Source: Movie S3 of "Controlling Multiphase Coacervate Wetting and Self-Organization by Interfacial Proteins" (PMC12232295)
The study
The authors make cell-free droplets (coacervates) as models of biomolecular condensates. Two types, UTP with poly-L-lysine (UTP/pLL) and UTP with the arginine 10-mer R10 (UTP/R10), are mixed. The authors test how the protein α-synuclein (αSyn), and charged molecules added after it, affect the arrangement of the droplets.

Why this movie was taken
It belongs to a set in which negatively or positively charged molecules are added to coacervates already incubated with αSyn (5.4 µM; about 20 to 30 min). Here the addition is D100, a negatively charged 100-residue poly-L-aspartic acid (2.5 mM), introduced from one side of a channel slide. Confocal fluorescence, single merged panel: green is FAM-labelled R10, which can be present in both droplet types; red is Alexa Fluor 647-labelled αSyn. Recording starts immediately after D100 addition. The printed clock (min:s) runs from 00:00 to 60:00 over 61 frames, about 1 min apart. Scale bar 5 µm.

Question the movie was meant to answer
After D100 is added, do the location of αSyn and the shape, internal structure and contacts of the droplets change, and if so how and when?

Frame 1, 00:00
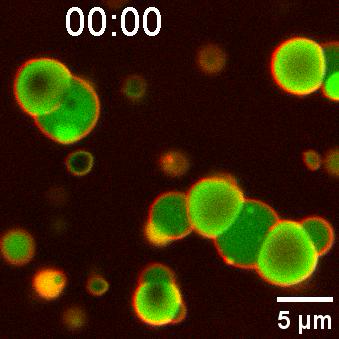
This is a cell-free model of condensates that share a solution without mixing. UTP, a small polyanion, holds each droplet together by pairing with a polycation, pLL in one type and R10 in the other. αSyn has a basic, amphipathic N-terminal half and an acidic C-terminal tail, so it can act like a surfactant at droplet surfaces. D100 is a long polyanion that should compete with both UTP and αSyn for the polycations, testing whether charge holds αSyn in place and whether αSyn in turn sets how the droplets touch.

At the start the droplets are stuck together but not merged. R10-rich and R10-poorer droplets alternate in a chain, the former probably UTP/R10 and the latter UTP/pLL. αSyn coats their solution-facing surfaces as a thin, nearly continuous shell, but is much weaker at the contacts, as expected for partial wetting in which the coat lowers the tension against water. The R10-poorer interiors nearly exclude αSyn, whereas the R10-rich ones hold roughly twice the solution signal.

R10 is already brighter at the periphery than in the core of the R10-rich droplets, and some partners contain R10-rich inclusions. In this study's αSyn-coated chains without D100, R10-rich droplets are evenly bright from edge to core. The dark cores are therefore more likely a very early D100 effect than inherited, although the αSyn dose differs and no pre-addition frame exists here.

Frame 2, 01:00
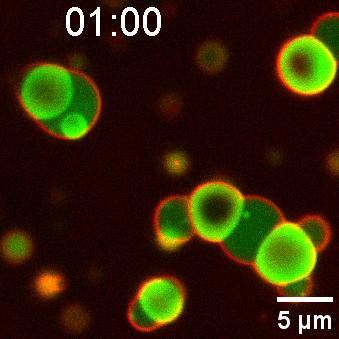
Within the first minute, R10 is probably redistributing between the two phases. The R10-poor droplets lose FAM-R10 signal in both the chain and the left-hand pair, while the R10-rich peripheries stay bright, which argues against simple bleaching. D100 may be pairing with pLL there and displacing R10, or R10 may be leaving for neighbouring droplets or solution. In the left pair, the R10-rich inclusion is now a rounded, sharply bounded compartment, consistent with stronger demixing.

That pair also loses its waist: one smooth αSyn-lined outline largely surrounds the R10-rich lobe, and αSyn at the internal contact has faded. This suggests a shift toward engulfment, although rotation could contribute.

αSyn still coats the solution-facing surfaces, so D100 has not stripped it off. The R10-rich cores do not change together: one in the chain loses both R10 and αSyn signal, while others look less dark, so hollowing is not yet separable from a changed optical section.

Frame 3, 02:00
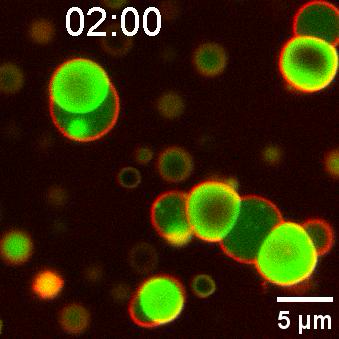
R10 now appears more concentrated in its own phase: the R10-rich lobes of the left-hand pair, the lower pair and the far end of the chain brighten, while their R10-poor partners stay dim. That supports R10 partitioning more strongly into one phase, perhaps as D100 takes over pLL in the other, although a focus shift could add to the brightening.

The left-hand pair turns and shows that engulfment is incomplete: its large R10-rich lobe still bulges into solution, so rotation probably explains part of the lost waist I described earlier. The smaller inclusion has not fused with that lobe, and little αSyn lies at their shared boundaries.

αSyn still lines the outer surfaces and the chain's main contacts hold. The chain's dark core partly fills back in while the upper-right droplet's darkens, so steady hollowing is not established. Small dark-centred droplets with faint R10 and αSyn rims also appear, probably drifting into focus.

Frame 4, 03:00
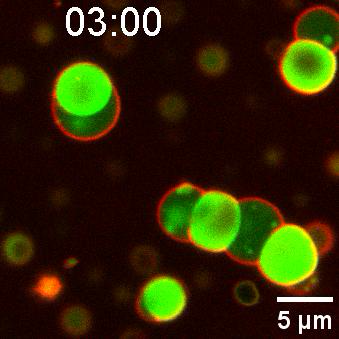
The R10-poor phase is probably expelling residual R10 internally: small R10-rich spots now stand out in the chain's middle droplet, and a rounded inclusion is visible in the upper-right R10-poor droplet, beside its R10-rich partner. If these formed in place, D100 is making R10 less soluble in that phase, though droplet rotation could also carry existing inclusions into the plane. The left pair's inclusion has blurred to a faint glow without clear growth of the main lobe, so it more likely left the plane than fused.

At the chain's near end, the R10-poor droplet and its R10-rich neighbour press together over a broader contact, from which most of the αSyn line has faded. Losing surfactant there could favour wetting, but this end has turned, as its displaced R10-rich cap suggests.

αSyn still coats the outer surfaces. The R10-rich cores are filling from the edge inward: the far-end droplet and the left lobe, dark-centred at the start, are now almost evenly bright, and the chain's other core has brightened strongly, while the upper-right core lags. D100 may be diffusing in and rebuilding the R10-rich phase as it goes; relief of FAM quenching could add to the rise.

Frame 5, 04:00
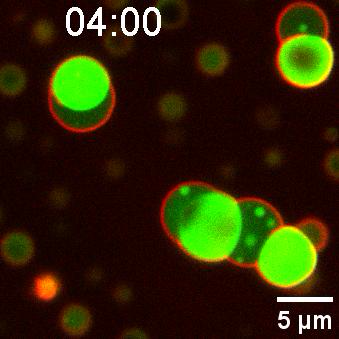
R10-rich material has probably coalesced within the chain. The R10-rich droplet near its near end has enlarged from about 4.9 to 5.9 µm, and the notch between it and its R10-poor partner has nearly smoothed out under one continuous αSyn-lined outline. Over the same minute, the free lower pair disappears from view. Its 3.8 µm R10-rich lobe would bring the fused droplet to about 5.6 µm, enough for most of the growth, so like phase may have fused with like, although the fusion itself fell between frames and the pair could simply have drifted away. The R10 bodies seen earlier in the near-end droplet may also have joined. The broad, blurred boundary there suggests a tilted interface or one still relaxing, without a distinct αSyn line.

In the chain's middle droplet, several rounder, brighter R10-rich inclusions now stand out. This strengthens the case for internal demixing and local coarsening, with a focus change still possible.

αSyn remains on the outer surfaces. The left-hand and far-end R10-rich lobes, dark-cored at the start, are now uniformly bright, at the limit of the display, and the chain's other core is close behind. The early R10 deficit in these cores was therefore transient; only the upper-right droplet still has a clearly R10-poor core.

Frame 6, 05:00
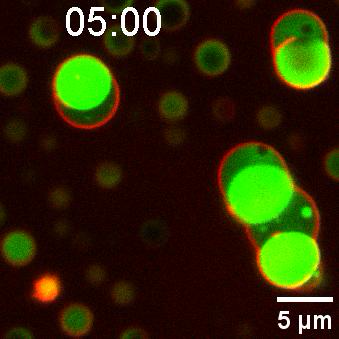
The droplets are shifting toward fuller wetting as αSyn thins at their contacts. In the upper-right pair, αSyn now lines only part of the internal boundary as a broken arc, and the notch between the partners has nearly smoothed out. The chain swings and compacts. Its middle R10-poor droplet stretches between both R10-rich neighbours, with only a short αSyn arc left at the far-end contact. D100 may be weakening αSyn's hold there, lowering the cost of phase-to-phase contact, although rotation changes which part of each boundary is in plane.

The enlarged R10-rich droplet is now rounded and sharply bounded, so last minute's blurred edge was a tilted or relaxing interface. The middle droplet shows fewer inclusions, one brighter, consistent with coarsening or movement out of plane.

Small dark pockets, low in both R10 and αSyn, appear in two R10-poor droplets. They may be dilute vacuoles, an early sign of D100 altering this phase. R10 signal there is no longer falling, so its depletion is not steady. αSyn still coats the outer surfaces.

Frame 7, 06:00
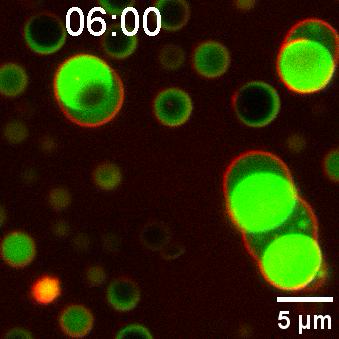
The clearest new behaviour is in the small free droplets. Several now look like shells, with FAM-R10 in the rim and little in the core, including blobs that were faint and out of focus a minute ago. In the darkest, αSyn lines only one side, and the lumen holds far less αSyn signal than the solution, so it is not simply solution let in from outside. D100 may be reorganising these droplets from within, making an R10-free pLL/D100 core or a sealed pocket of fluid that αSyn cannot enter. In prion–αSyn coacervates, excess RNA, another polyanion, likewise displaces αSyn and produces hollow condensates (PMC8894376). The droplets also look larger, so swelling is possible, but drift into a more central section would reveal existing shells. One neighbour's core fills in instead.

In the left-hand pair, a blurred, R10-depleted pocket now cuts into the R10-rich lobe where it meets its partner. It may be a vacuole or an indentation by the R10-poor phase.

The dark pockets noted at 05:00 have gone from the chain and upper-right pair, so they were transient or left the plane. The chain's middle inclusion is also dimmer. Contacts hold, and αSyn still coats the large assemblies.

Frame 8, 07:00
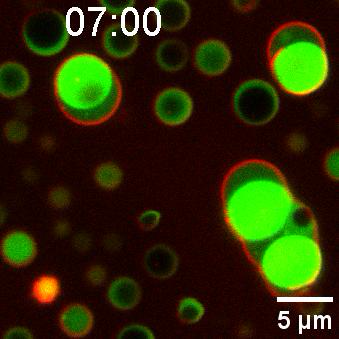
The R10-poor phase now seems to be forming dilute vacuoles. In the chain's middle droplet, a round cavity about as dark as the solution opens just beneath the αSyn-lined surface, next to where a small R10-rich inclusion sat. D100 may be rearranging the ion pairing that holds this phase together, so that it expels water and small ions faster than they can escape. An existing cavity rotating into the plane remains possible.

Hollow small droplets persist and more are visible: one faint blob now resolves into a shell, another droplet's core darkens, and two newly visible droplets have off-centre lumens under R10 rims of uneven thickness. The darkest shell keeps its size, so it gives no support for continued swelling. Its αSyn arc fades and its thicker R10 side shifts, probably through rotation.

The left pair's pocket shrinks and brightens within a rounder R10-rich lobe, so it is closing or leaving the plane. A partial αSyn arc still marks the upper-right contact, and αSyn still coats the large assemblies.

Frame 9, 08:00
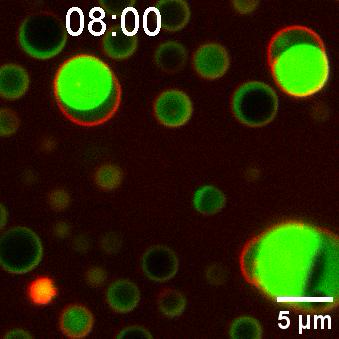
The chain's two R10-rich droplets have probably fused. The chain has swung partly out of view, and one R10-rich body now shows, capped by αSyn-coated R10-poor phase. Its curvature fits a droplet about 7.1 µm wide, whereas the two droplets, about 5.7 and 5.2 µm wide a minute ago, would give about 6.9 µm together. The merger fell between frames, and part of the body lies beyond the edge. An elongated dark cleft follows this body's boundary with the R10-poor phase, with another cavity nearby, so dilute fluid may be collecting along that contact.

Hollowing may also be reaching a droplet that was filled. At the left edge, a free droplet that held R10 throughout under an αSyn rim is replaced by a wider, dark-cored shell with R10 in a thin rim and little αSyn. If it is the same droplet, D100 probably drove a lumen to open and swell within a minute while αSyn left its surface; a newcomer drifting in is equally possible. The darkest existing shell keeps its size.

The left pair's pocket has vanished, so it was transient or left the plane. αSyn still coats the large assemblies, with only a short arc entering the upper-right contact.

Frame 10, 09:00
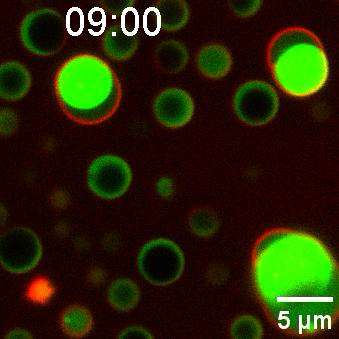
Hollow R10 shells are becoming the common form among the free droplets. A blurred droplet in the open centre now resolves as a shell about 4 µm wide, and the shell below it widens from about 3.3 to 4.2 µm as its R10 rim sharpens. Both probably settled toward their equators in the focal plane, so this is not good evidence of swelling. The droplet between the two large pairs also darkens in its core, but it was as dark at 06:00, filled in by 08:00 and now widens slightly, so shifting focus or a moving lumen explains it as well as R10 clearance. Its αSyn rim weakens in the same minute. The shell that appeared at the left edge last minute keeps its size. These shells carry little αSyn in section.

The former chain has turned, and its long dark cleft gives way to a blurred, R10-poorer indentation in a single R10-rich body about 7 µm wide. The cleft therefore closed or left the plane, leaving persistent fluid build-up at that contact unproven.

Both large pairs keep their partial engulfment, uniformly R10-rich lobes and αSyn coats. Inside the left lobe, however, αSyn is now about 1.5 times the solution signal, down from more than twice at 03:00. D100 is probably drawing αSyn out of the R10-rich phase while the shape holds.

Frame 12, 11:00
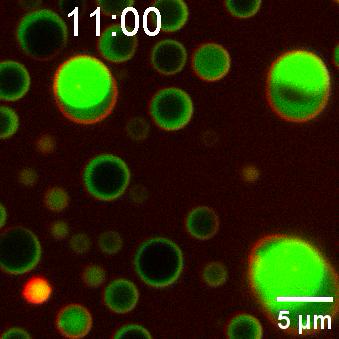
The free R10 shells and the large assemblies can probably merge. The upper-right pair drifts toward the hollow shell beside it, and the two touch at 10:00, when the shell's R10 is thickest away from the contact. By 11:00 the shell is gone and the pair is larger and smoother. Its R10-poor half is brighter in FAM-R10 and contains a dark pocket along the internal boundary, as if the shell's wall fused with that phase and brought its lumen along. The added size roughly fits, though the fusion fell between frames. This would make the shells compatible with the R10-poor phase. The R10-rich lobe stays separate, so that immiscibility persists.

αSyn still encloses the assemblies, but its line around the upper-right pair weakens by over a third in this minute, against about a tenth around the left pair. Adding the surface of a nearly bare shell would dilute the coat in this way, with a small focus shift contributing. The left pair's R10-poor crescent brightens without any visible fusion, and small droplets sharpen everywhere. Several filled free droplets now show darker cores, consistent with continued hollowing, with the same caveat.

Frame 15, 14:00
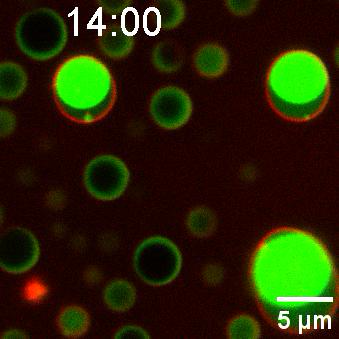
The large assemblies are relaxing toward smooth, partly engulfed pairs. In the upper-right pair, the dark pocket shrinks to a blurred indentation and then disappears; the R10-rich lobe becomes round and sharply bounded, cradled by an R10-poor crescent. This fits interfacial tension rounding the lobe after a fusion, with the shell's R10 perhaps sorting into it, although reorientation could reveal the same geometry. The upper-right crescent dims step by step from 12:00 to 14:00, as such sorting predicts, whereas the left crescent had already dimmed by 12:00. The lower-right R10-rich body also rounds up.

αSyn is leaving the assemblies slowly. Inside the left and upper-right R10-rich lobes its signal has fallen close to that of the solution, from over twice it a few minutes ago, and the left pair's rim excess is about a quarter lower than at 03:00. The solution is not dimming, so bleaching alone does not explain the loss. A coat still encloses the combined surfaces but is hardly detectable at the internal boundaries. A small R10-rich spot at the left pair's outer edge suggests residual demixing.

Most shells keep their sizes, and free-droplet intensity alternates with focus, so neither swelling nor further hollowing is supported. One shell near the top becomes lopsided, with R10 and faint αSyn on opposite sides, through wall rearrangement or rotation.

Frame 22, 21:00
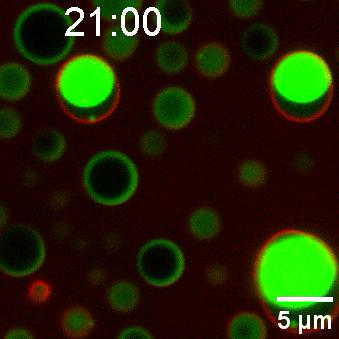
The large pairs are demixed but still dynamic: the left pair takes a brief disturbance and returns to the same geometry. At 15:00 a dark pocket indents its R10-rich lobe at the internal boundary while its R10-poor crescent brightens; the pocket fades over the next few minutes and the crescent dims. A shell may have fused out of plane, its R10 sorting into the lobe, or a vacuole may have formed and discharged. The upper-right crescent does not brighten with it, so this is a local event rather than a focus shift.

αSyn keeps leaving. Inside the left lobe its signal equals the solution's by about 18:00 and falls just below it by 21:00, when the upper-right lobe is level with solution; the larger lower-right body still holds about 1.7 times as much. The left pair's rim excess is about 40% lower than at 03:00, so the coat persists but thins. D100 probably outcompetes αSyn for R10, and the larger body loses it more slowly.

Two free R10 shells widen, the central one from about 4 to 4.8 µm, mostly between 18:00 and 19:00, then hold. The abrupt step suits coalescence out of plane better than steady swelling, but a focus shift remains possible. The lower shell does not grow, and two other hollow droplets look filled in, so hollowing is not uniformly progressive. A small αSyn-bright body now resolves as a coated droplet, probably through focus.

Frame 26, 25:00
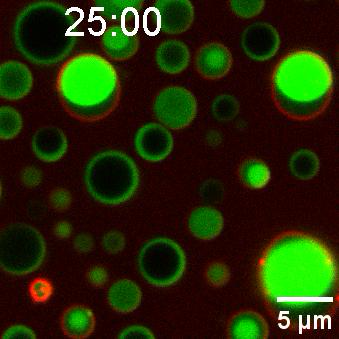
Free droplets now show several internal states. Those with an αSyn rim gain an R10-rich core, clearest in the one left of the right-edge shell: its core brightens by 22:00, then lies off-centre, leaving an αSyn-lined, R10-poorer crescent. At least three others show similar cores, so they resemble small versions of the large pairs. Many nearly bare droplets are hollow, but not all: one left of the lower-right body and one between the large pairs carry little αSyn yet stay filled with R10, and the first brightens. Losing the coat is therefore not enough to make a lumen. R10 may be demixing and coarsening within the αSyn-coated class; better focus helps reveal the cores, but they persist as focus fluctuates.

Dark pockets come and go within about a minute in the R10-rich lobes, in the left pair at 22:00 and the upper-right pair at 24:00. This recurrence favours repeated small fusions or vacuole discharge. One small droplet becomes a shell, widening from about 2.4 to 3.3 µm after 24:00, by coalescence or refocusing.

αSyn still encloses the large pairs, but the left pair's rim excess is now only about half that at 03:00. Bright αSyn spots sit on the lower-right body, possibly clusters or docked droplets, and the small αSyn-bright body shows internal compartments.

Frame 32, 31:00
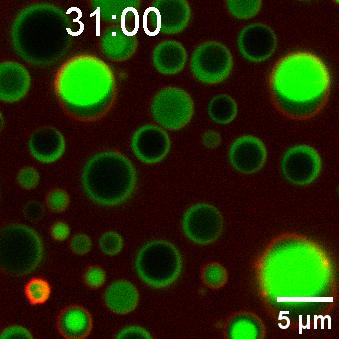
Free droplets are being converted to hollow shells one at a time, in abrupt steps that look more like fusion than gradual R10 clearance. A filled droplet left of the lower-right body, steady at about 2.9 µm, becomes a shell about 3.7 µm wide by 26:00 and then holds. Its lumen first lies on the side where a faint hollow neighbour has just vanished, then centres, as if the two merged.

Two αSyn-coated droplets with R10-rich cores also switch, by 27:00 and 29:00, to wider shells with little visible αSyn, so the coated state is not permanent. Fusion with bare shells probably dilutes or displaces αSyn and redistributes the core's R10, although sudden D100-driven vacuolation or replacement by newcomers remains possible. The coat of the first had already weakened before it switched, so gradual αSyn loss may make droplets easier to merge. The right-edge shell jumps from about 2.7 to 3.6 µm by 28:00, its lumen off-centre.

Neighbours hold their appearance during these steps, so focus alone is unlikely; the brighter small cores at 31:00 do reflect a focus shift. The large pairs keep their geometry and a weakened outer αSyn coat.

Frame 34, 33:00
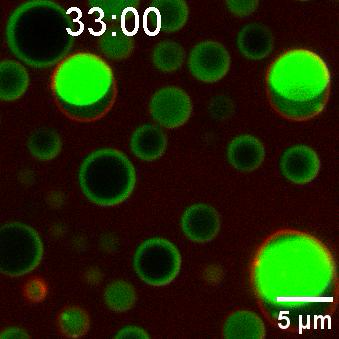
Another αSyn-coated droplet switches state, again abruptly. At the bottom edge, the R10-rich core and its αSyn rim are lost within a minute, leaving a slightly wider droplet (about 3.3 to 3.7 µm) with R10 dispersed and little visible αSyn. Its neighbours dim only modestly in that minute, so fusion with a bare droplet, which would mix the R10 and dilute the coat, remains the best guess; sudden D100-driven remixing is possible.

The upper-right pair probably takes in R10 too. Its crescent brightens by 32:00 while the left pair's stays dim, then a small R10 spot sits at its outer edge and the lobe's internal boundary turns mottled, as if R10-rich material were sorting into the lobe.

By 33:00 the focal plane has moved toward the equators of the large bodies. The small droplets' fading and the partly filled lumens of smaller shells are therefore not dissolution or refilling. This plane shows weak αSyn rims enclosing all three large bodies, with little at the internal boundaries. Inside the left and upper-right R10-rich lobes αSyn is now only about half the solution signal, while the larger lower-right body has just come down to solution level, so αSyn is being excluded from a phase that once held it.

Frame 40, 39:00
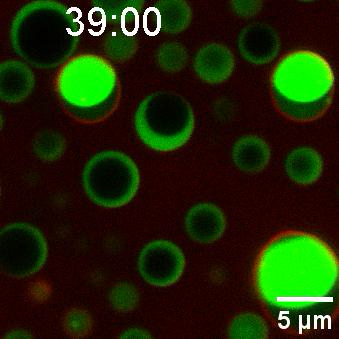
Fusion between free droplets now has its best evidence so far. A filled, R10-containing droplet and the hollow shell beside it lie side by side through 36:00; by 37:00 both are gone and one wider shell sits between their former positions. Its lumen is strongly off-centre, leaving R10 in a thick crescent and almost no wall on the opposite side. This supports fusion over gradual R10 clearance.

The product is about 5.3 µm wide, whereas spheres of the sectioned widths (about 3.8 and 3.3 µm) would give only 4.5 µm. Either the lumen took up fluid, or the parents were cut off-equator; the "filled" one may have hidden a lumen. The lumen shifts, then stays off-centre, so the wall does not quickly even out.

The upper-right pair again forms a pocket, from 36:00 to 37:00, and heals by 38:00. αSyn still encloses the large bodies but is barely detectable on the new shell; dimming of small droplets is mainly focus.

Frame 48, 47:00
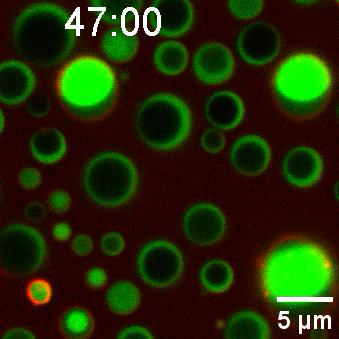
Free droplets keep turning into hollow shells one at a time, in sudden steps. Two faint droplets, one left of the lower-right body and one right of the central shell, stay small through 44:00. By 46:00 they are clear shells, the first about 2.8 µm wide and the second about 3.3 µm. Their small neighbours barely sharpen in that time, so focus alone is a poor explanation. Fusion with an out-of-plane shell or sudden D100-driven vacuolation both fit. The bottom-edge droplet near the lower-right body also switches, replacing its R10-rich core with an off-centre lumen by 44:00.

The fused central shell keeps its roughly 5 µm width while its thick R10 side shifts and then looks more even, so its lumen moves without further swelling.

At 47:00 the focus drops toward the small droplets' equators, so their brightening and the large bodies' narrower, blurrier sections are not growth or αSyn loss. This plane shows αSyn concentrated around the small compartmented body and one R10-cored neighbour, unlike the bare shells. The large pairs keep their two-phase geometry, and αSyn-bright spots persist on the lower-right body.

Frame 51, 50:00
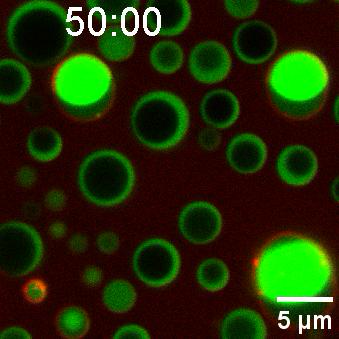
The system stays arrested as separate bodies over these three minutes, with no visible fusion or new shell. The same free droplets keep their neighbours and the hollow shells hold their widths, so the shell wall seems able to enclose its lumen for minutes without either swelling or collapsing. Walls remain uneven in several shells, including the central one and the one toward the right edge, which suggests that an off-centre lumen costs little interfacial energy.

The smallest droplets dim, brighten slightly and dim again together as the focal plane moves, so they are not dissolving, and the partly filled small lumens are not refilling.

This higher plane again shows αSyn around both phases of the large pairs, with little at the internal boundaries. One αSyn-bright spot stays at the same place on the lower-right body from 48:00, more like an attached cluster or droplet than freely spreading surfactant. A tiny spot with R10 signal at the left pair's outer edge may be another docked or demixing droplet.

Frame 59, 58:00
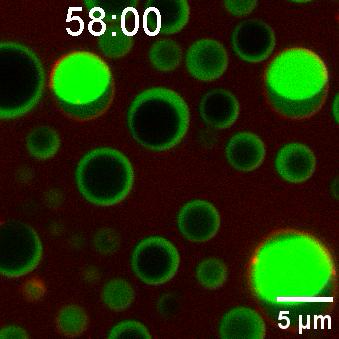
Two hollow R10 shells fuse, giving the clearest such event so far. The large shell above the left pair and the smaller one at the left edge stay in near contact through 57:00. By 58:00 both are gone, and one shell with a single lumen and a fairly even wall sits between their former positions. Their walls must have joined and the lumens merged within a minute, so the slow step is probably forming contact rather than merging. The product is about 6.7 µm wide, against roughly 6.5 µm expected from the parents' sections, so little or no extra fluid uptake is needed.

It now lies close beside the left pair without merging, perhaps because the remaining αSyn coat there resists fusion; the pair's rim excess is down to about a third of its early value.

The large bodies are also disturbed. The lower-right R10-rich body shows a notch at its boundary with the R10-poor phase at 56:00 that has gone by 57:00, another brief pocket. In the upper-right pair, the R10-rich lobe turns faintly mottled and slightly dimmer from 57:00 while the left lobe does not, so R10 there may be diluting locally. Both keep their two phases. A tiny αSyn-containing spot persists at the left pair's internal boundary from 51:00. The central shell becomes slightly wider and lopsided by 51:00, but the focus shifts then, also dimming the smallest droplets.

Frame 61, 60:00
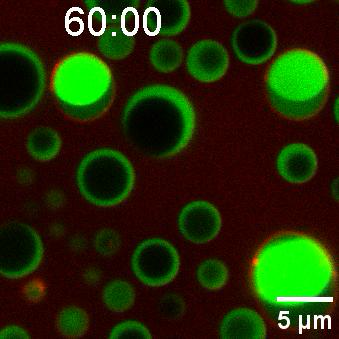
Coarsening continues to the end, probably through another shell fusion. By 59:00, the two similar R10 shells to the right of the central shell, and the faint droplet between them, are gone, while the central shell has widened. At 60:00 it is about 6.5 µm wide, against roughly 6.4 µm expected if its 5.5 µm sphere absorbed both 3.5 µm shells. However, it barely moved toward them, so surface pinning, or swelling with the shells lost elsewhere, remains possible. Its lumen is strongly off-centre, with R10 thick on the side toward the lost shells and almost no wall opposite.

The upper-right pair's disturbance deepens. Its lobe, already slightly dim at 58:00, dims further and blurs into a brighter crescent at 59:00, then regains a sharp boundary by 60:00 but stays dimmer than the left pair's. R10 has probably been shared between lobe and crescent, or R10-poorer material absorbed, without obvious growth.

After an hour in D100, αSyn still outlines the two-phase pairs, but with only about a third of its early rim excess around the left pair. The R10-rich lobes of the left and upper-right pairs, which once held over twice the solution signal, now hold about a quarter of it, while the solution itself has brightened by nearly half since 03:00. That fits release of αSyn rather than bleaching, though fresh αSyn could also flow in. Without a no-D100 comparison over the hour, the cause remains unproven here.

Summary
UTP pairs with pLL or R10 to form two coexisting droplet types. At 00:00, R10-rich and R10-poor droplets adhered in chains and pairs; αSyn coated their outer surfaces and filled the R10-rich phase to about twice the solution signal. Dark R10-poor cores in the R10-rich droplets filled from the edge inward by 04:00–07:00, while R10-poor droplets dimmed. Contacts smoothed and like phases probably fused within the chain (04:00, 08:00), leaving smooth, partly engulfed pairs from 14:00 to 60:00. The pairs took brief pockets and R10 influxes without mixing.

αSyn left steadily. Its signal inside the left and upper-right R10-rich lobes reached solution level at about 18:00 and 21:00, the larger lower-right body at about 33:00, and the first two ended near a quarter of it. The left pair's rim excess halved by 25:00 and fell to about a third by 60:00. The solution brightened meanwhile, so bleaching is not the main cause.

From about 06:00, free droplets appeared as R10 shells around lumens with little αSyn. Some drifted in, but later conversions were abrupt and in place (26:00–46:00). Shells probably coarsened by fusion at 37:00, 58:00 and 59:00.

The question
Largely answered for what changes, not for why. αSyn location changes: it fades from internal contacts by 05:00, drains from R10-rich interiors and thins on outer surfaces from the first minutes to 60:00. Contacts and shape change early: the chain compacts by 05:00 and partly engulfed pairs form by 14:00. In this study's movies, αSyn addition exposes the R10 cores and builds chains, so D100 appears to undo the coat and part of that arrangement, but full droplet-in-droplet engulfment does not return here. Internal structure changes through R10 redistribution (00:00–07:00), hollow shells (from 06:00) and transient pockets in large bodies. R10 brightness saturates in the lobes, and drift, rotation and focus blur the timing of small-droplet events. Competition of D100 for R10 and pLL fits; excess RNA similarly displaces αSyn and hollows prion–αSyn coacervates (PMC8894376). Without pre-addition frames, a no-D100 control over the same hour or labelled pLL and D100, neither cause nor composition is settled.

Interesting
1. Shell lumens are far darker than the solution in the αSyn channel, from the first shells to 60:00, and filled free droplets lose αSyn too. The lumens may be an R10-free pLL/D100 phase that excludes αSyn, or fluid sealed by the walls. The exclusion is clear; the mechanism is not. Label pLL and D100, add fluorescent dextrans of graded size, and bleach the lumen to test exchange.

2. Free droplets become hollow abruptly while large pairs persist. Fusion with existing shells could spread the hollow state; αSyn coats or the stronger R10 phase could protect the pairs. A strong polyanion also turns only the host phase of other multiphase coacervates into vesicles, preserving the guest domains (PMC13182209). Image fast z-stacks with labelled D100 and pLL, varying αSyn dose and droplet size.

3. Fused shells keep strongly off-centre lumens (37:00, 60:00), almost without wall on one side. The lumen may sit cheaply near the surface, or the wall may relax slowly. The asymmetry is clear; its cause is uncertain. Measure wall FRAP, micropipette relaxation and three-dimensional shape over time.

